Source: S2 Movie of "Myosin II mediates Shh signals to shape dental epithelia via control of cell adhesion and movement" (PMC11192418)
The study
The authors examine how non-muscle myosin II and Shh signalling act in the epithelium of the embryonic mouse incisor as it invaginates, using conditional knockouts, drug-treated explants and live imaging of mandible slices.

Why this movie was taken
It is part of the basic description of normal cell behaviour in control tissue, before comparison with mutants. Sagittal mandible slices from K14CreER;R26mT/mG embryos (about E13.0; the methods give dissection at E12.5) were cultured and filmed by two-photon microscopy. Membranes are labelled: green (membrane GFP) in cells where CreER has recombined the reporter, and their progeny; red (membrane tdTomato) where there was no CreER activity. The epithelium has a basal layer and suprabasal cells lying on its apical side. Magenta dots were added by the authors to mark what they follow. Single panel; one frame every 5 min, clock in h:min, 00:00 to 02:50. Scale bar 10 µm. Z-stacks were taken at 3 µm steps; whether this is one plane or a projection is not stated.

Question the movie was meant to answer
What does the marked epithelial cell do over time, and how is its position related to the basal and suprabasal layers?

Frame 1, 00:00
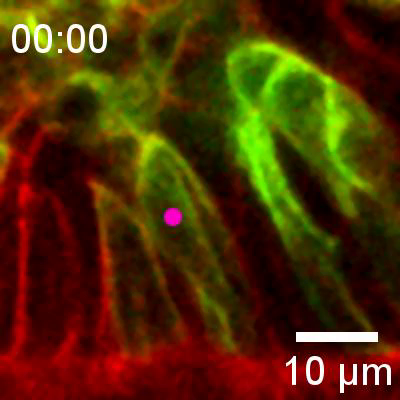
The basal layer of the invaginating incisor epithelium is a packed sheet of tall cells. Their bases rest on the basement membrane, and their apices face the suprabasal cells that fill the inside of the bud. The dense, purely tdTomato tissue beneath the bases is presumably dental mesenchyme, where K14CreER is not active. Mosaic recombination lets single cells stand out, and membrane GFP mixed with tdTomato in many of them probably means older tdTomato has not yet turned over.

The marked cell is a basal cell at this point. It is a slender, tilted column, nearly 30 µm long, running from the mesenchymal border to a blunt apical tip just under the suprabasal cells. Its more brightly GFP-labelled neighbours have swollen apical bodies on narrow processes directed toward the base, a shape expected where nuclei sit at different heights in a crowded, pseudostratified layer.

The movie asks whether such a cell keeps its place. In other pseudostratified epithelia, cell bodies move apically, round up and divide, then return; alternatively, a cell could release its base and join the suprabasal layer. The marked cell is still elongated, with no sign of rounding, and a single frame cannot tell which course it will take.

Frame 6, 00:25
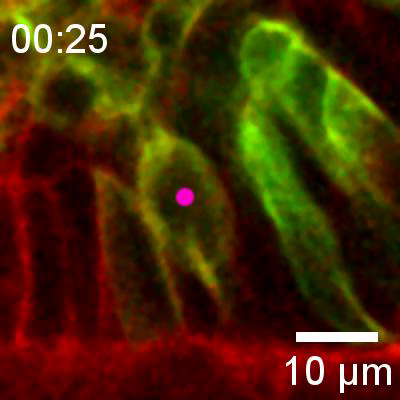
The marked cell is gathering its volume into the apical half of the basal layer and has begun to round. The change is slight at first, clear by 00:10, and continues to 00:25: the slender column, about 6 µm wide, becomes an oval body about 11 µm across. Its apical tip stays just under the suprabasal cells, while its basal part thins to a narrow process that fades just short of the mesenchymal border. Some of the widening could be apparent, because a second contour along one flank at 00:00 may have been an overlapping neighbour.

This shape fits apical movement of the nucleus and early mitotic rounding, in which cortical actomyosin and rising internal pressure probably swell the body. Nuclei are unlabelled and no division is visible, so early exit toward the suprabasal layer remains possible. The thin process may still tether the cell to the basement membrane, or may leave the plane.

The bright GFP-labelled neighbour broadens lower down instead, perhaps as its nucleus moves basally.

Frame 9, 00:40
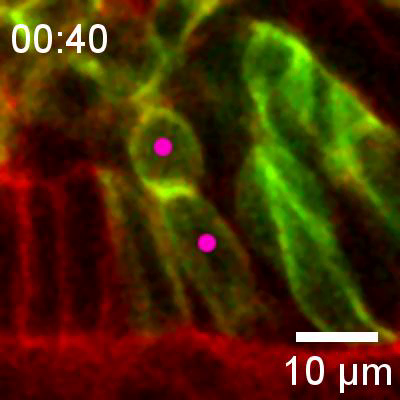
The marked cell has divided along its long axis, leaving one daughter apical and one basal, so the rounding was mitotic rather than early exit. Cleavage is fast: a single oval at 00:25 is two bodies by 00:30. The membrane between them gathers into a compact, bright spot at 00:35 and spreads into an interface about 6 µm wide by 00:40. This fits an actomyosin ring closing, then new apposed daughter membranes expanding, though neither myosin nor the spindle is labelled.

The daughters quickly differ. The apical one stays round, about 9 µm across, and shifts a few micrometres toward the suprabasal cells. The basal one fills out along the former thin process into a column reaching almost to the mesenchymal border, so it has probably inherited the basal attachment. The apical daughter shows no basal process in view. It could become suprabasal or reinsert, so position at birth does not settle fate.

The bright GFP-labelled neighbour's bulk keeps moving basally beneath a narrowing apical neck.

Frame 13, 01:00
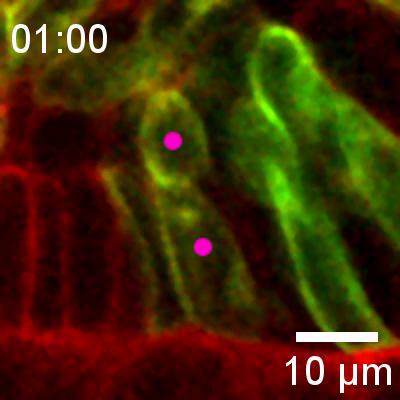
The two daughters are taking on different relationships to the layer, but the apical one has not clearly left it. The basal daughter broadens toward the mesenchymal border, where its base is now about 8 µm across, as expected of a cell re-forming a basal column. The apical daughter stays round until 00:55, then becomes a narrower oval about 11 µm long as its apical end advances roughly 2 µm. It is probably relaxing from mitotic rounding. It lies above the apices of the tdTomato columns on one side but beside taller GFP-labelled cells on the other, and still shows no basal process. The daughters' interface loses its sharp brightness and curves, perhaps as junctions and membrane are remodelled; the spot beneath it at 01:00 could be internalised membrane or a midbody remnant.

Beside the bright GFP-labelled neighbour, a dimmer cell rounds to about 10 µm by 00:55 and shifts apically, perhaps entering mitosis. Its earlier overlap may have contributed to the "neck" I assigned to that neighbour.

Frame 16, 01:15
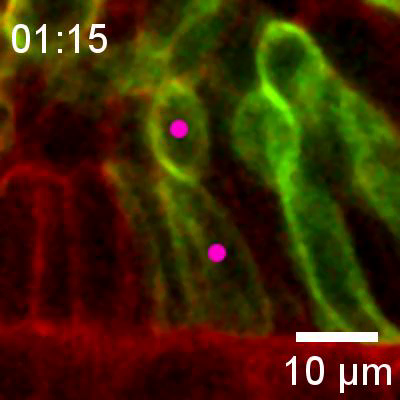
The two daughters are separating further into distinct shapes, but they still touch. The apical daughter slims to about 7 µm across while lengthening slightly to about 12 µm, and its centre moves some 1.5 µm toward the suprabasal cells. It now has a smooth, rounded basal end with a bright contour against its sister, and still no visible basal process. Nearly all of it lies above the apices of the tdTomato columns, which favours a suprabasal position, although reinsertion or a thin process out of plane is not excluded.

The basal daughter now reaches the mesenchymal border with a base 9–10 µm wide and tapers to a narrow apex beneath its sister. Adhesion to the basement membrane probably helps it spread there. The spot in its apical part blurs by 01:10 and is no longer distinct at 01:15, so it was transient or left the plane.

The dimmer neighbour stays rounded and becomes more compact without dividing, consistent with mitosis but not proof of it.

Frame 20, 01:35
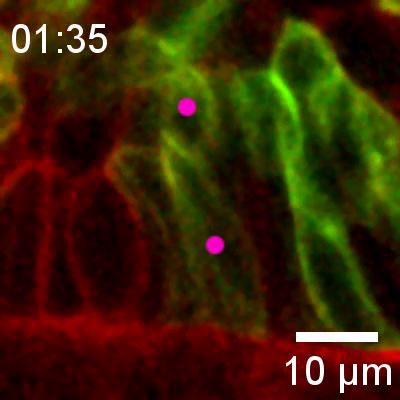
The basal daughter is rebuilding a full-height column as its apical sister moves farther into the suprabasal region. From 01:20 to 01:35 the basal daughter extends its apex about 4 µm beneath the rising interface, while its broad base stays at the mesenchymal border; this probably combines post-mitotic elongation with squeezing by neighbours. The slim GFP-labelled cell alongside also widens its apex to 6–7 µm, so basal cells appear to close over the space the apical daughter occupied.

The apical daughter's centre shifts some 2.5–3 µm, leaving its body almost wholly above the neighbouring apices. It still touches its sister and shows no basal process, which strengthens the case for a suprabasal position, though its blurring outline means an out-of-plane process could be missed.

On the other side of the slim cell, a tdTomato basal cell swells from about 6 to 9 µm wide, bowing both lateral membranes outward into an oval that still reaches toward the border. The marked cell changed in the same way before it divided, so this is probably mitotic rounding, although a nucleus moving into view could also widen it. The dimmer GFP-labelled neighbour loses its round shape after 01:25. It may be leaving mitosis, but two daughters are not resolved.

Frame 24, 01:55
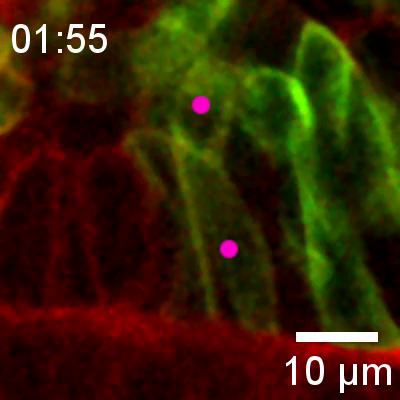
The two daughters have settled into different positions: the basal one is now a column within the layer, and the apical one keeps its place above it. The marked cells and their neighbours drift together by about 1.7 µm along the layer, so this is tissue movement, not migration. The basal daughter spans roughly 23 µm from the mesenchymal border to a blunt apex 5–6 µm across. Its lateral border with the slim GFP-labelled cell becomes one continuous line, as expected if their membranes are now apposed along most of their height, although better focus could contribute.

The apical daughter barely rises relative to its sister, so its earlier shift has slowed. Its rounded end still rests on her apex and shows no basal process. With no sign of reinsertion 85 min after division, a suprabasal position looks increasingly likely.

The swollen tdTomato cell stays a single oval, 8–9 µm wide at 01:45, and by 01:55 its body reaches nearer the apical surface. Its lasting swelling fits mitosis better than a nucleus simply passing through the plane, but it has not divided. The dimmer GFP-labelled neighbour rounds up again at its base and remains a single body, which weakens my suggestion that it was leaving mitosis.

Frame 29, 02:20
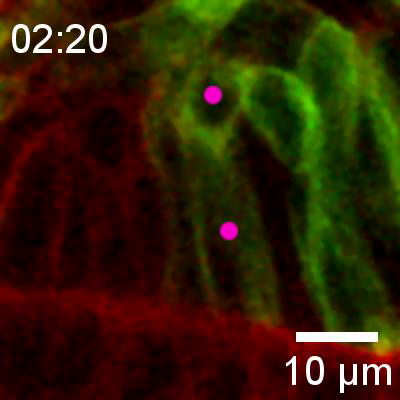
A second basal cell, the swollen tdTomato one, now appears to divide along the same axis as the marked cell. At 02:00 its single oval is replaced by a round apical body about 7 µm across above a basal body, with a bright membrane patch between them. The patch is a compact spot at 02:05 and fades by 02:15, like the marked cell's cleavage site. A focal shift is now the weaker explanation, because the swelling came first and the membrane brightened between the two bodies. The new apical body lies at the apical end of the layer, less far out than the marked apical daughter.

The marked apical daughter keeps her place over her sister, and most of their shared shift follows the rising mesenchymal border. From 02:05 her basal end tapers, and a brighter patch about 3 µm deep then joins it to the basal daughter's apex. This may be their contact seen obliquely or a short process, so reinsertion remains possible. The basal daughter stays columnar and reaches the border.

Neighbours close around the marked apical daughter. On one side, the slim GFP-labelled cell seems to extend along her flank; on the other, the dimmer neighbour contacts her above a narrow, dark wedge, probably a weakly labelled basal cell. The dimmer neighbour tapers without dividing, so my suggestion of mitosis now looks unlikely after more than 80 min.

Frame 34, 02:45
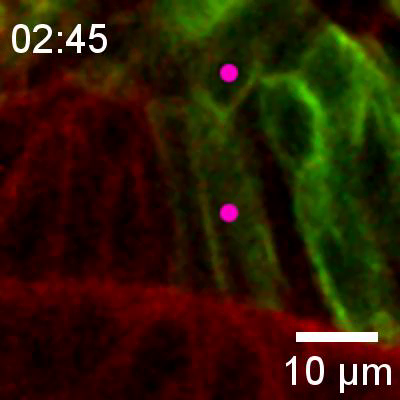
The stacked daughters keep their separate places, and the layer is closing beneath the apical one. Her basal end narrows to a V from about 02:30, and the brighter patch under it resolves by 02:45 into thin membranes meeting at a point. This favours an obliquely viewed contact over a short process, and no basal process is visible about 2 h 15 min after division. She rises roughly 2.5 µm, but the mesenchymal border rises nearly 2 µm too, so most of this is tissue movement.

The basal daughter remains columnar at about 23 µm, spanning from the border to her sister's underside. The weakly labelled wedge cell extends its apex along the apical daughter's other flank, leaving her only a narrow contact with the dimmer neighbour. Such expansion probably helps hold her above the layer. The slim GFP-labelled cell now ends in a flat apex near her basal tip, so its apparent extension along her flank was probably overlap.

The dimmer neighbour becomes a compact oval without dividing. The apical body from the tdTomato division stays at the apical end of the layer, its base drawn to a point between narrow columns from 02:25. It lies level with neighbouring apices, so it could be wedging back into the layer or being squeezed out of it. Which column is its basal sister cannot be told.

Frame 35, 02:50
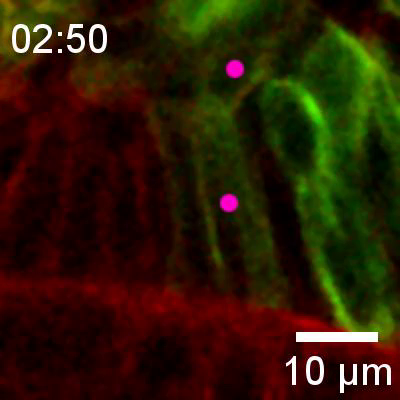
The stacked arrangement holds to the end of the movie: one daughter remains a basal column and the other sits above it, about 2 h 20 min after division. The basal daughter still spans from the mesenchymal border to her sister's underside. The apical daughter shows no basal process and moves less than 1 µm. Her membrane against the wedge cell stays sharp, but the side facing the basal daughter and the slim GFP-labelled cell blurs into a diffuse patch. That half of the V has probably tilted or left focus; one blurred frame does not show that her shape changed.

The dimmer neighbour's flat apex becomes a dome but the cell does not divide, so its changes in shape do not require mitosis.

This single division thus keeps a basal cell and places its sister above the layer, a possible way to thicken the epithelium. In the molar placode, vertical divisions are enriched and stratification depends on cell division (PMC4760321). The apical daughter's commitment is unproven: in another control slice from this study, an apical daughter sat above her sister for about 2 h and only then sent a protrusion back to the basement membrane. The movie ends soon after that delay, without a fate marker and with out-of-plane attachment still possible.

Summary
The incisor's basal layer is a crowded, pseudostratified epithelium, and one marked basal cell divided in it to leave a daughter at each of two levels. At 00:00 it was a tilted column nearly 30 µm long, reaching from the mesenchymal border to just below the suprabasal cells. By 00:25 its volume had gathered apically into a rounded body. Two bodies were present by 00:30, stacked along the cell's long axis, with a clear interface between them by 00:40. The basal daughter filled the old basal territory, regained a broad base at the border by 01:15 and was columnar again by about 01:55. The apical daughter slimmed and rose above neighbouring apices until about 01:35, then largely kept her place relative to her sister. From 02:20 to 02:50 basal cells closed around her base, and much of the pair's later shift was tissue movement. An unmarked tdTomato basal cell nearby swelled from about 01:20 and by 02:00 appeared to divide along the same axis. Adhesion and actomyosin probably drive these shape changes, but neither was labelled.

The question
The marked basal cell rounds apically and divides perpendicular to the layer. One daughter stays basal and the other takes a position above the layer. The movie answers clearly for the division and the basal daughter: 00:00 shows the single column, 00:25–00:40 rounding and cleavage, and 01:35–02:50 the basal column reaching the mesenchymal border. It answers only partly for the apical daughter. She sits above neighbouring apices by 01:35 and shows no basal process through 02:50, about 2 h 20 min after division. However, her outline blurs late, as labels fade or focus shifts, and a thin out-of-plane process could be missed. Another control slice from the same study shows an apical daughter beginning to return to the basement membrane about 2 h after division, so later reinsertion cannot be excluded. Two cells dividing on this axis in one field cannot show how common it is.

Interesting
1. The basal daughter and her neighbours seem to close beneath the apical daughter (01:35–02:45). Their expanding apices may block her reinsertion or push her upward. I am moderately sure of the closure and unsure of its effect. Full 3D imaging with ablation of selected neighbours, or local myosin inhibition after cytokinesis, could test this.

2. Two unmarked neighbours behave differently. The tdTomato cell swells to about 9 µm wide, then shows two stacked bodies with a bright spot between them (02:00–02:05); I am fairly sure this is a second vertical division, but its daughters cannot be followed far. A dimmer GFP-labelled neighbour rounded by 00:55 and stayed compact or repeatedly changed shape without dividing in view. It could be moving its nucleus, delayed in mitosis, squeezed, or starting to leave the layer: in another control slice, a delaminating cell keeps a rounded apical body on a thin basal process for hours. A nuclear or cell-cycle reporter with full 3D views would separate these.

3. The mesenchymal border rises about 6–8 µm under the tdTomato columns and the marked cells but little under the brightest GFP-labelled cells, so it slopes by 02:50. This could be bending linked to invagination, mesenchymal growth or slice deformation. I am sure of the shift, not its origin. Wider-field tracking with fiducial beads, with and without myosin inhibition, could distinguish them.

